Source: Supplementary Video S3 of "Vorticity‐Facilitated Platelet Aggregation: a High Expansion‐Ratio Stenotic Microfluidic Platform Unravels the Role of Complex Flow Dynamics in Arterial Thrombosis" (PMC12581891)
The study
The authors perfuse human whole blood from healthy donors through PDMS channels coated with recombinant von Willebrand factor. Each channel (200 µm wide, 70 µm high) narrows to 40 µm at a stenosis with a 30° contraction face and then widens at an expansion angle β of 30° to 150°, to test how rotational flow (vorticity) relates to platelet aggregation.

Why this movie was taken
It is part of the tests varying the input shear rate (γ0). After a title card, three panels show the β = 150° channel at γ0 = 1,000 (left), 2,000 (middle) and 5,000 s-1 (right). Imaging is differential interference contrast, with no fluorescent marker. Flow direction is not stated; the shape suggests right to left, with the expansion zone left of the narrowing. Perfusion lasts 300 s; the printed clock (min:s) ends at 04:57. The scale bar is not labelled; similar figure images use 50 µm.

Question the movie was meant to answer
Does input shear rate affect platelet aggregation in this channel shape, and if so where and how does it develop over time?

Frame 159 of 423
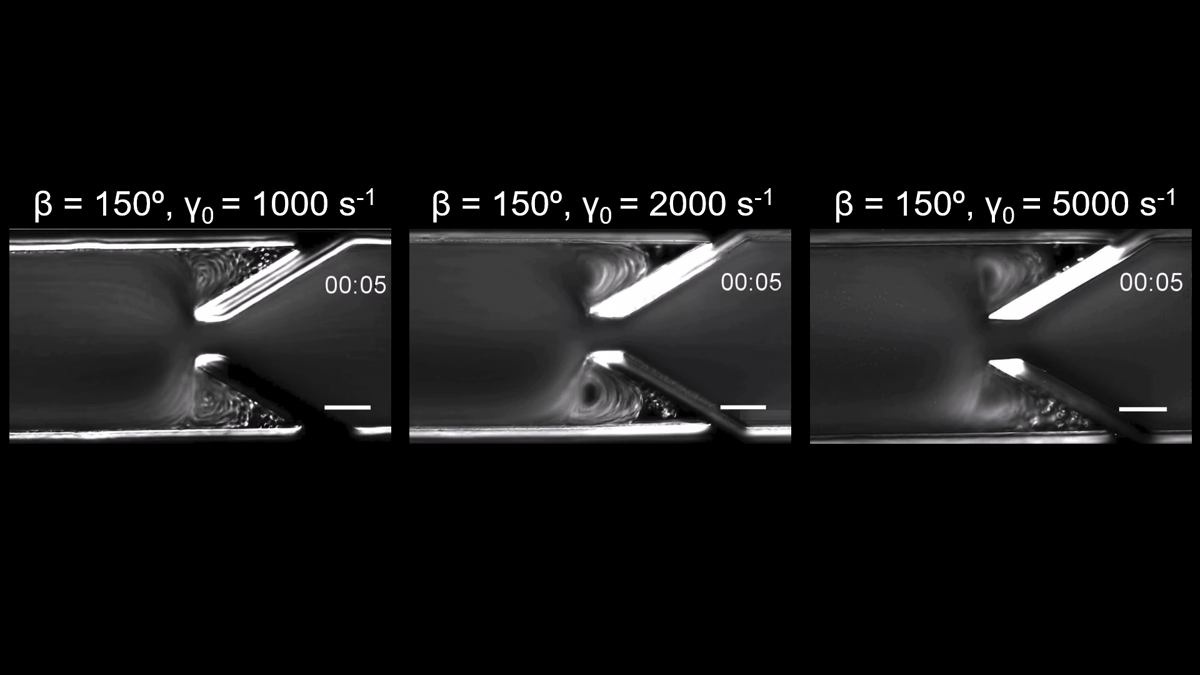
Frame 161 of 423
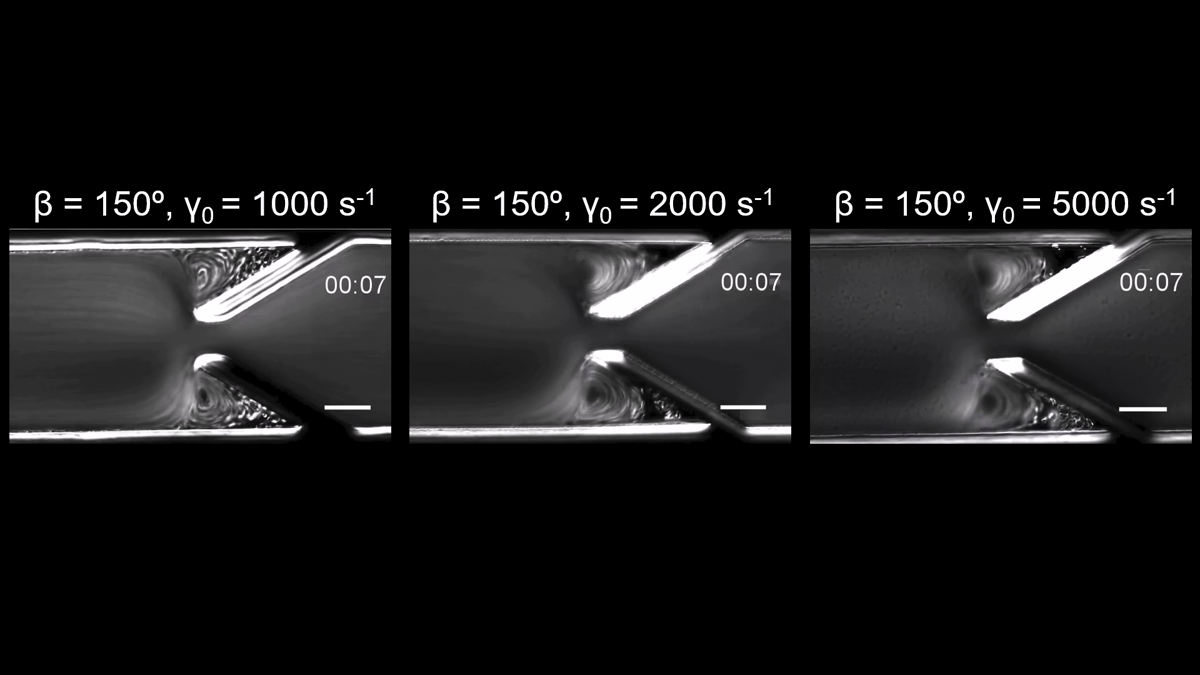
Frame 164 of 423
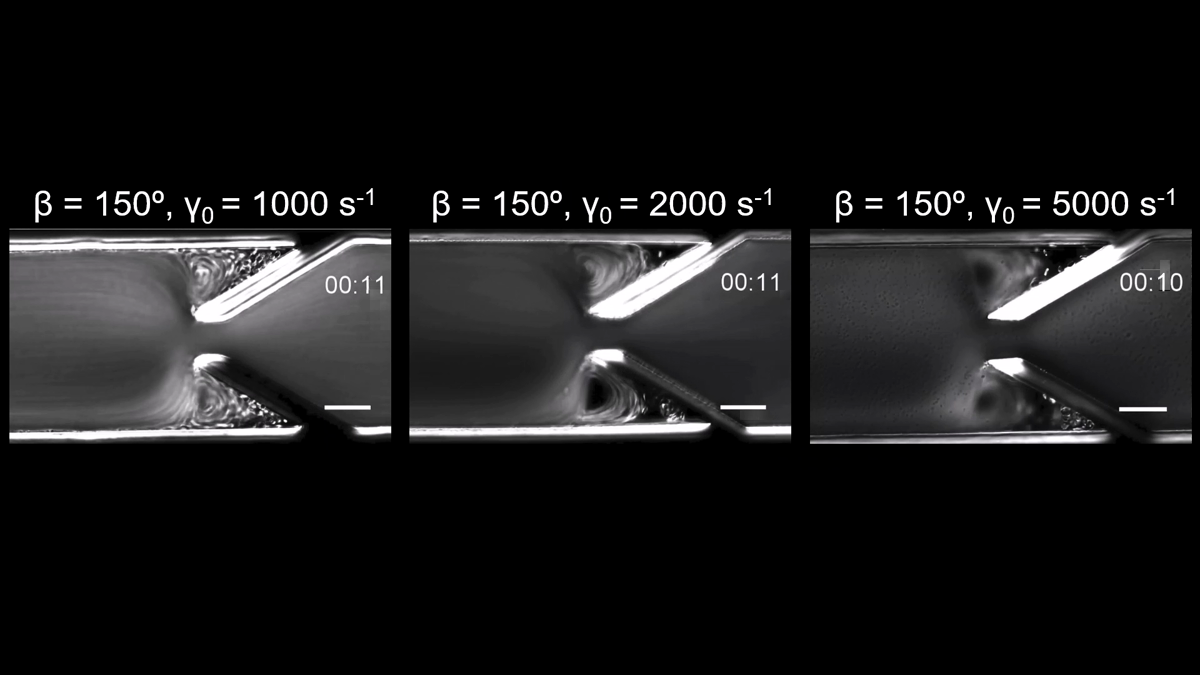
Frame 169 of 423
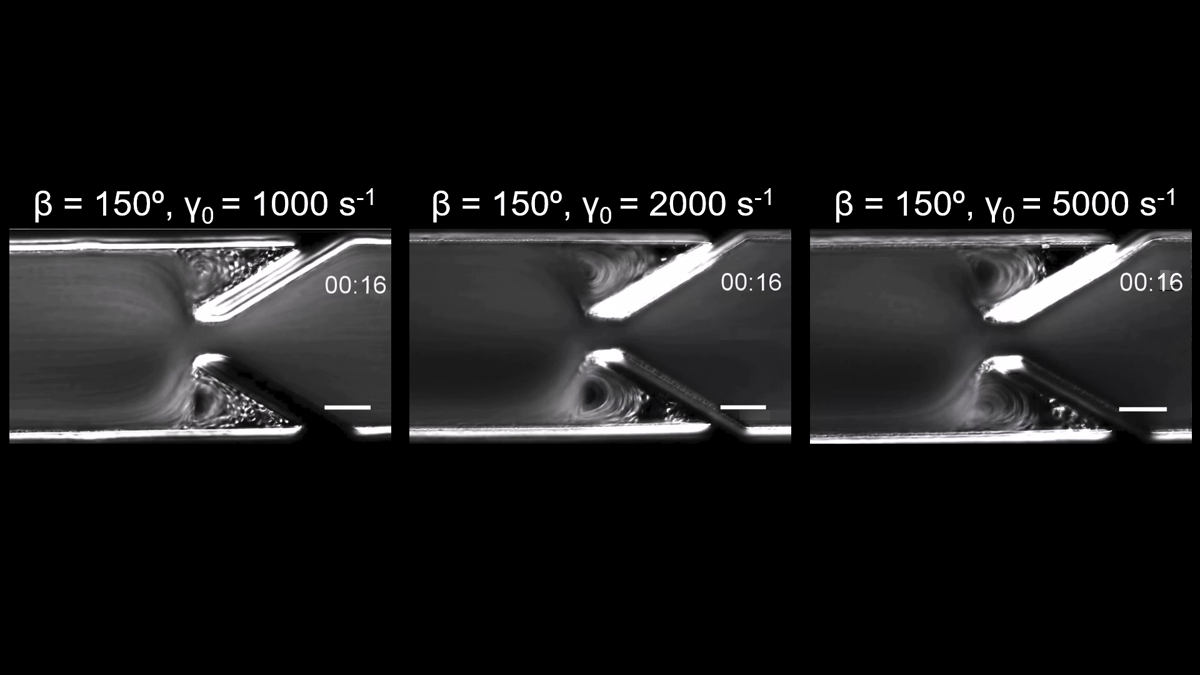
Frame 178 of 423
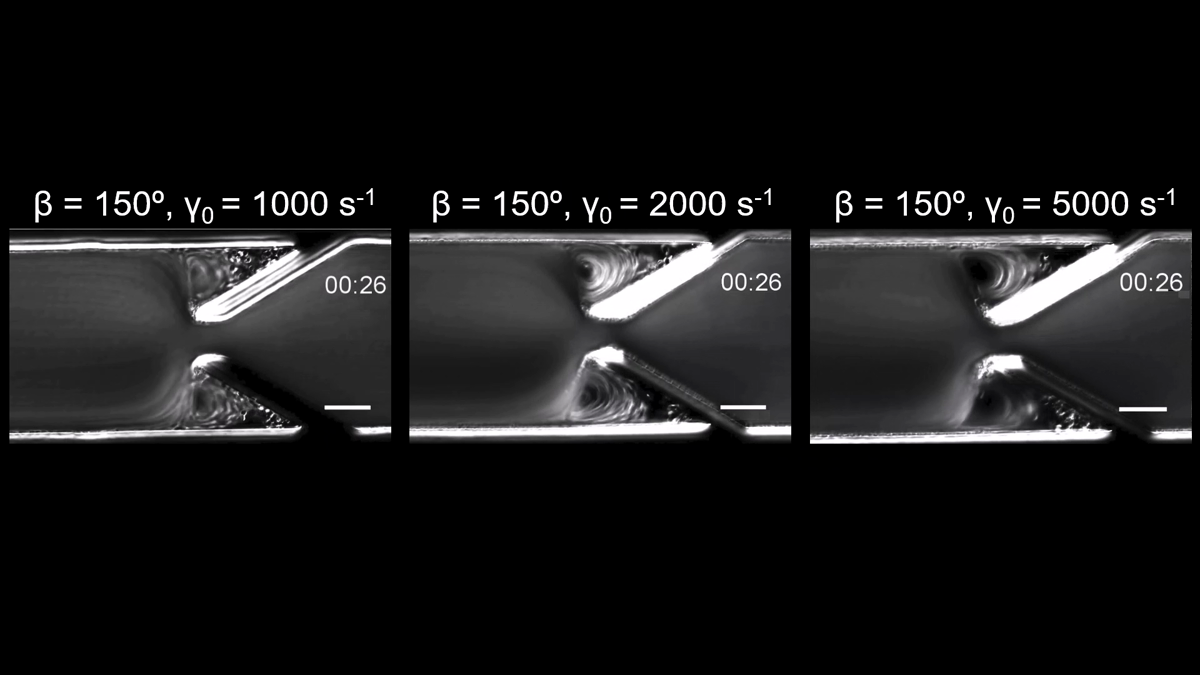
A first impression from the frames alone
The platelet mass fills roughly the footprint of the first eddy and stops near its edge. Seen: in frames 159-164 the cell-filled eddy runs from the tip to the side wall and ends at a clear inner edge, with a dark gap and loose cells beyond. In frames 288-307 the deep margin of the grainy mass lies at nearly the same distance from the tip, and the deepest part of the pocket stays unfilled. By-eye comparison of close-ups, not an overlay. Inference: the outer streamline of the eddy may limit how far platelets are delivered, so the aggregate becomes a cast of the eddy that fed it. This is more specific than 'aggregation near vortices' and predicts aggregate shape from the early flow.

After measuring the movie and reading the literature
Platelet clump only briefly matches first eddy
In one of three films of the same channel shape and flow rate, a platelet clump behind a narrowing briefly covered most of the area of the first blood eddy and then shrank back, and the other two films and a channel with a different angle do not support the eddy acting as a mould.

The tests that matter came out against the idea. If the first eddy moulds the aggregate, replicate channels should fill their eddies; in 1 of 3 did the mass cover over 80% of it, and 0 of the 2 other movies repeated it. If the eddy is the template, it should beat plain geometry; a disc centred on the tip fits better in 28 of 30 windows. If early flow sets the shape, a channel with a smaller early eddy should make a smaller mass; at β=90° (one channel) the early corner zone lies within about x = 577-592 px, yet the later mass margin lies at 540-560 px in both pockets, having passed it by 20 px or more. That last test concerns the flow-side margin, not the deep one. The decisive test, streamlines measured together with labelled platelets, cannot be run here.

What was seen in the S3 pocket is real but passing. Walls are steady. The early eddy ends at x = 639-642 px; at frames 286-292 the mass ends 7 to 29 µm short of it. Overlap peaks at 0.77-0.81 around frame 297, falls to 0.33-0.44 by 325, recovers to about 0.6 at 374, and falls again. The eddy edge also moved: by 00:43-01:04 cells circulated 9-24 px deeper, and by about 01:13 the visible eddy had gone.

In S2, under the same nominal conditions, the mass usually covered only 15-35% of the eddy, at most 56%. In S1 it came close to the former eddy edge but covered at most 62% of its area, and packed cells beside it hide any crossing.

A weaker reading remains: the eddy edge may cap the deep margin at β=150°. Two advances in S3 end just short of it. But only one channel came near enough to test this, and in the S3 upper pocket the mass met the edge or passed it by 4 px. I give it 10%.

The simplest account, partly inference, is growth from the tip into a confined pocket. The cause of the retreats is untested.

The source paper prints streamlines above aggregates of similar outline (Fig 2) and reports that β=90° aggregates reshape the flow, so the aggregate can make the eddy as well as follow it. Its Fig 3A endpoints leave much of the pocket open. I found no claim there about the margin. A tube-connector study had already suggested that flow reattachment limits thrombus length. The result is a useful negative, scored low.

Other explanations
(1) Eddy edge as a loose upper limit on the deep margin. For: not clearly passed in the S3 and S2 lower pockets (2 of 2 where crossing could be seen), close approach in S3 twice. Against: S2 stops far short so it tests nothing; in the S3 upper pocket the mass reaches the edge or 4 px past it at row 249 (647 against 643 px); the edge itself shifts 9-24 px; at β=90° the flow-side margin passes the early zone by 20 px or more. About 10%.

(2) Strict cast of the first eddy, as first written. Against: 0 of 2 repeats, brief match, disc null, β=90°. About 3%.

(3) Imaging effect. The eddy is visible only where red cells scatter light, and mass edges come from brightness in one focal plane, so both margins may be misplaced by several µm and some retreats may be focus or tilt. Drift is excluded. About 12%.

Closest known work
PMC12581891 (source, opened): same device; aggregates located in the vortex zone, streamlines and aggregates shown together. Missing there: an overlay and a test of the margin.

PMC5686247 (opened by keyword): thrombus at a tube connector stayed about 0.5 mm long from 10 to 60 min with flow reattachment at 1.5 mm; authors suggest reattachment inhibits further growth. Same idea; differs in size, pulsatile flow and device. This is the nearest outside paper.

PMC7596481 (opened by keyword): aggregate growth and shrinkage in stenotic chips, more shrinkage on the downstream side; same kind of retreat, seen after occlusion; no eddy comparison.

PMC3163425 and PMC3806794 (listing only): vortices and aneurysm thrombus; wall streams feeding aggregates at a micro-stenosis.

Left as new: only the measured overlay, which is negative for a cast, and the advance-and-retreat of one margin.

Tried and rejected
Strict cast: rejected (0 of 2 repeats, time course, disc null, β=90°). Drift: excluded. My first hand-in counted S1 as a repeat and said the β=90° panel could not be used; measuring both removed the first and made the second count against the claim. S3 upper pocket: edge and mass agree within 4 px at frame 286 on rows 249-253, but the mass is back at 595-599 px by 340; at mid rows the eddy meets the ramp. S3 5,000 s-1 lower pocket: early edge threshold-dependent (1013-1079 px), not used. S3 1,000 s-1: eddy persists, pocket never fills, so no margin to test. Edge values at 664, 689 or beyond 180 px (S1) are loose cells or walls; S2 edges of 1033-1042 px at frame 286 match moving-cell streaks in the kymograph.

Could not be run: simultaneous streamlines and labelled platelets; repeats at other angles beyond one β=90° channel.

